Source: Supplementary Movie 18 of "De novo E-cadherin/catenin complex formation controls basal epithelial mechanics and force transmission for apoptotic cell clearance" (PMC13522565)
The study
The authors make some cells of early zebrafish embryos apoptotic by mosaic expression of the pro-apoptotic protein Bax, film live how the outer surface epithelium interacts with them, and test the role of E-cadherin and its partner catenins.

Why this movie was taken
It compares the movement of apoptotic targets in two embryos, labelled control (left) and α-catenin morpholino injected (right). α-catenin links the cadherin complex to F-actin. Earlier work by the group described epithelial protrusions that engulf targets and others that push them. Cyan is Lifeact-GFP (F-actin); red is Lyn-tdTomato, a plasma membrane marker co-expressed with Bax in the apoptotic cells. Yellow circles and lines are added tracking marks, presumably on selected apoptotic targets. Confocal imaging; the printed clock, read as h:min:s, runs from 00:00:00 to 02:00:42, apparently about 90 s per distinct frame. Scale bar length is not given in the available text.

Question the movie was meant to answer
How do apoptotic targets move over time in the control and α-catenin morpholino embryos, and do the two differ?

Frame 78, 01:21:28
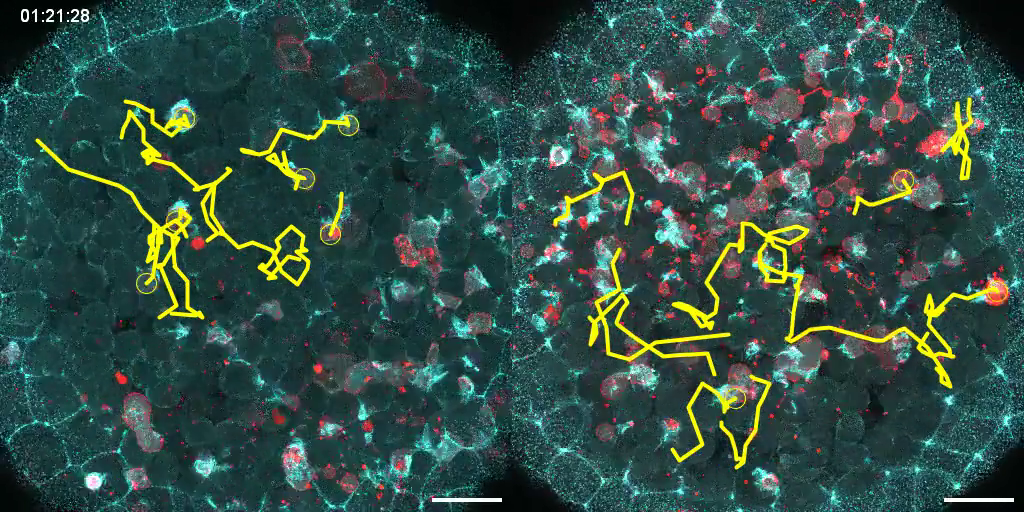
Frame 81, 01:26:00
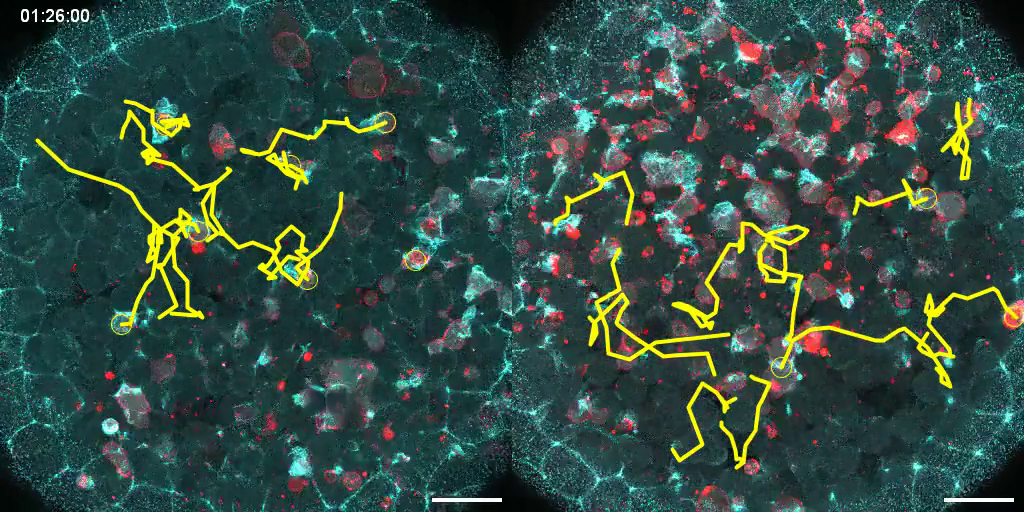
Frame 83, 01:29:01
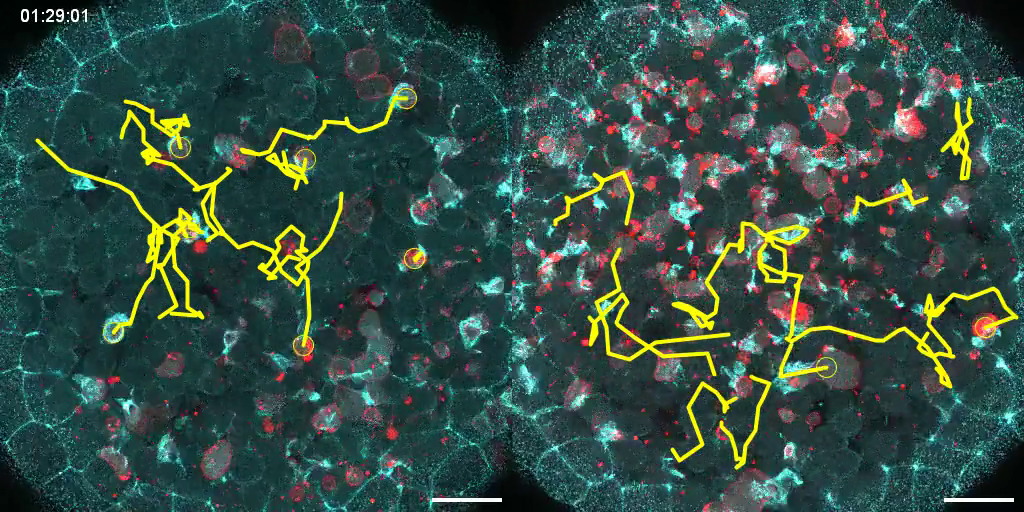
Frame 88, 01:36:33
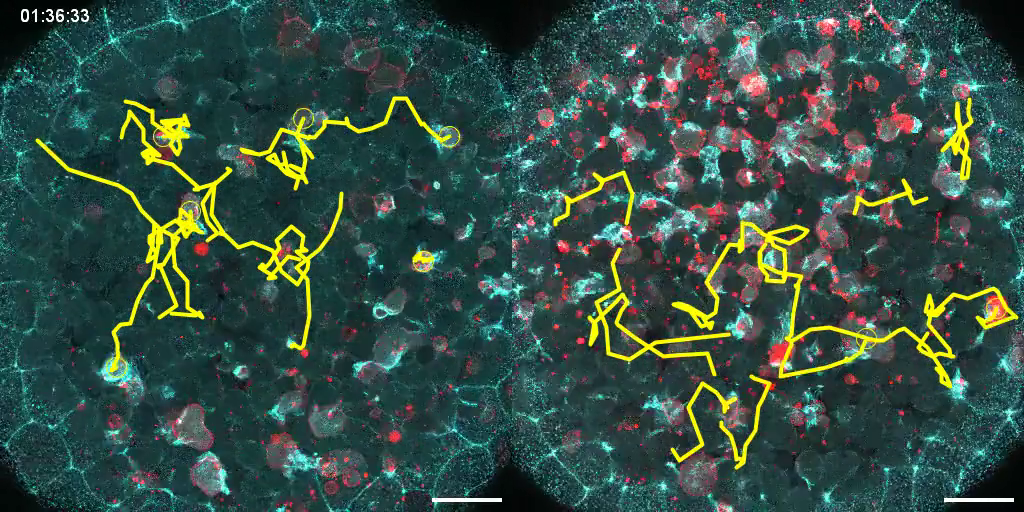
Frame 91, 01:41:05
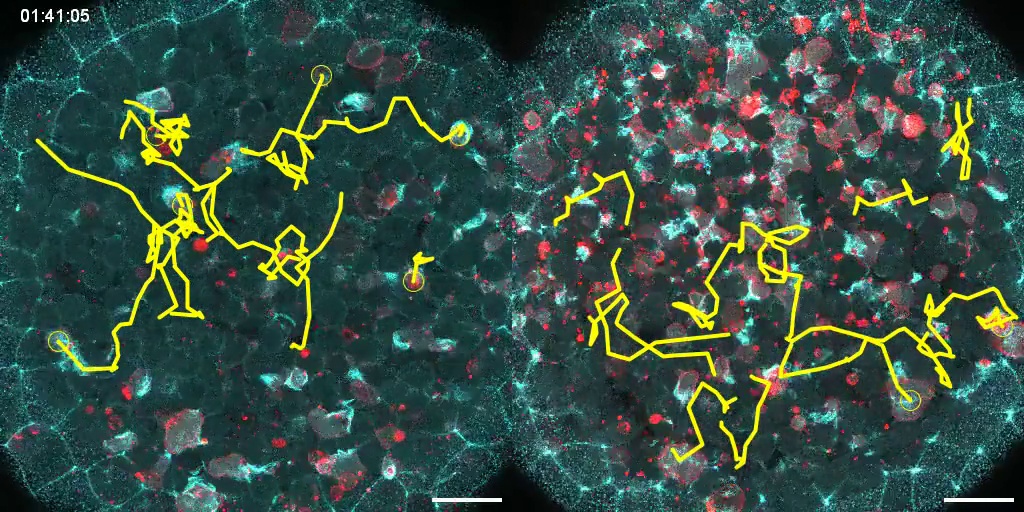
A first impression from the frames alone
Large dying cell rounds, jumps and travels with actin at its rear: possible self-propulsion. Seen: an elongated, marker-positive cell about as large as a living deep cell rounds up, jumps about one diameter leaving a broad actin streak behind, then creeps, stalls and later runs more than two diameters while changing shape. Known: confined zebrafish progenitors can switch to amoeboid, stable-bleb migration with a contractile actomyosin rear. Inference: some trailing actin may be the target's own uropod rather than an epithelial arm. Transport persisting without α-catenin would then say little about epithelial force coupling.

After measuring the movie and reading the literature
Dying cell probably pushed; self-propulsion not shown
One large dying cell in an α-catenin-depleted zebrafish embryo moves in bursts with actin behind it, but that actin carries little of the dying cell's membrane marker, which fits pushing by the surface epithelium better than self-propulsion, and its first "jump" falls on an unmarked break in the recording.

The cause of this cell's movement cannot be tested directly here: Lifeact is in every cell, one plane is shown, and target contractility was not blocked. What follows concerns one cell in one embryo.

The movement is largely as described. A dying cell about 30 µm across is elongated at frames 81-82, lies far to the right and rounder at 83, creeps, stalls, then at 89-91 runs down and right with actin behind it. Supplementary Movie 17 shows the same event without tracks.

Of its two large steps, one is unreliable. At 82→83 the whole morphant image decorrelates, 0.47 against about 0.7 for neighbours, as it does at 66→67; the control panel dips less, to 0.58-0.60. In Movie 17 the change equals two to three ordinary frames, although the clock advances 91 s. I infer a pause, a refocus or both. The Methods take each track's largest step over 90 s, so this 18 µm/min step could set that track's maximum; whether it entered the plot is unknown. The later step, 24.8 µm or 16.4 µm/min, falls on normal frames.

Does the trailing actin belong to the dying cell? A uropod would be wrapped in its red membrane marker. In six of six actin regions the red excess is below that of five of five body regions. After the first step actin stays where the cell had been. Before the second, a bar of actin lies across the target and the cell leaves on its far side. Two of two control sequences that I chose show similar trailing actin.

Some results go the other way. Three of six regions have interquartile ranges crossing zero, an unmarked living cell reads +17, and strongly red spots lie beside the actin in all three profiles. They may be separate fragments, but could be target tethers. Actin opposite to travel fits either mechanism. No other movie gave a scored repeat.

Pushing by an epithelial arm is the better reading, at about 80%; self-propulsion, alone or combined, is not excluded. The paper already reports that arms and target movement persist without α-catenin and that pushing need not use this linker. A reviewer asked whether targets are self-propelled, and the authors answered with earlier and new tests. Stable-bleb migration (PMC4328143) has a constant shape that this cell lacks. The finding is ordinary; what remains is the caution about the recording breaks.

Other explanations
1) Self-propulsion with a contractile rear (first reader): about 10%. For: bursts, shape change, actin at the rear, pale haze showing Lifeact in the target, marker-positive spots at streak ends. Against: weak marker in the actin itself, actin left behind, little rear actin during the creep, no steady balloon shape; the authors' reply.
2) Mixed, pushed but with a contractile response of the target: about 10%; not separable here. Two-lobed outlines at Movie 17 frames 208-209 fit this, or indentation and squeezing.
3) For the jump only: a different cell picked up after the break, perhaps 15%. Size is similar and no pale marked cell is at the new place in frame 204. Does not explain the later run.
4) Tissue drift: excluded; global shift is about 1 px or less in these pairs, while the cell moves 43-64 px in the two large steps.

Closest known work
PMC13522565 (opened, source): same movie, same question and the passive-pushing answer. Left over as new: only that the recording breaks at 82→83 and 66→67, which matters for speeds across them. PMC4328143 (opened, passages): stable-bleb migration of zebrafish progenitors, contractility-driven with an invariant balloon-like shape; same embryo type, but those cells are not reported there as dying in the passages read, and this cell keeps changing shape. PMC4598863 (abstract only): actin-rich contractile rear in Dictyostelium; different organism. Hoijman et al. 2021 (origin of epithelial arms and of the motility tests): not found in the search, not opened, known only through the source.

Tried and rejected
First phase-correlation script failed, redone on Movie 17. Automatic segmentation merged the target with a neighbour (203-204) and with the streak (205, 212); its steps were replaced by author circles and hand-placed centres. A simple red/blue ratio did not separate streak from junctions cleanly (0.46-0.63 v 0.58-0.62); it was replaced by red excess with target body and bright target as positive controls. Movies 12, 13 and 8 were viewed but too coarse in these views to score actin-trailed transport.

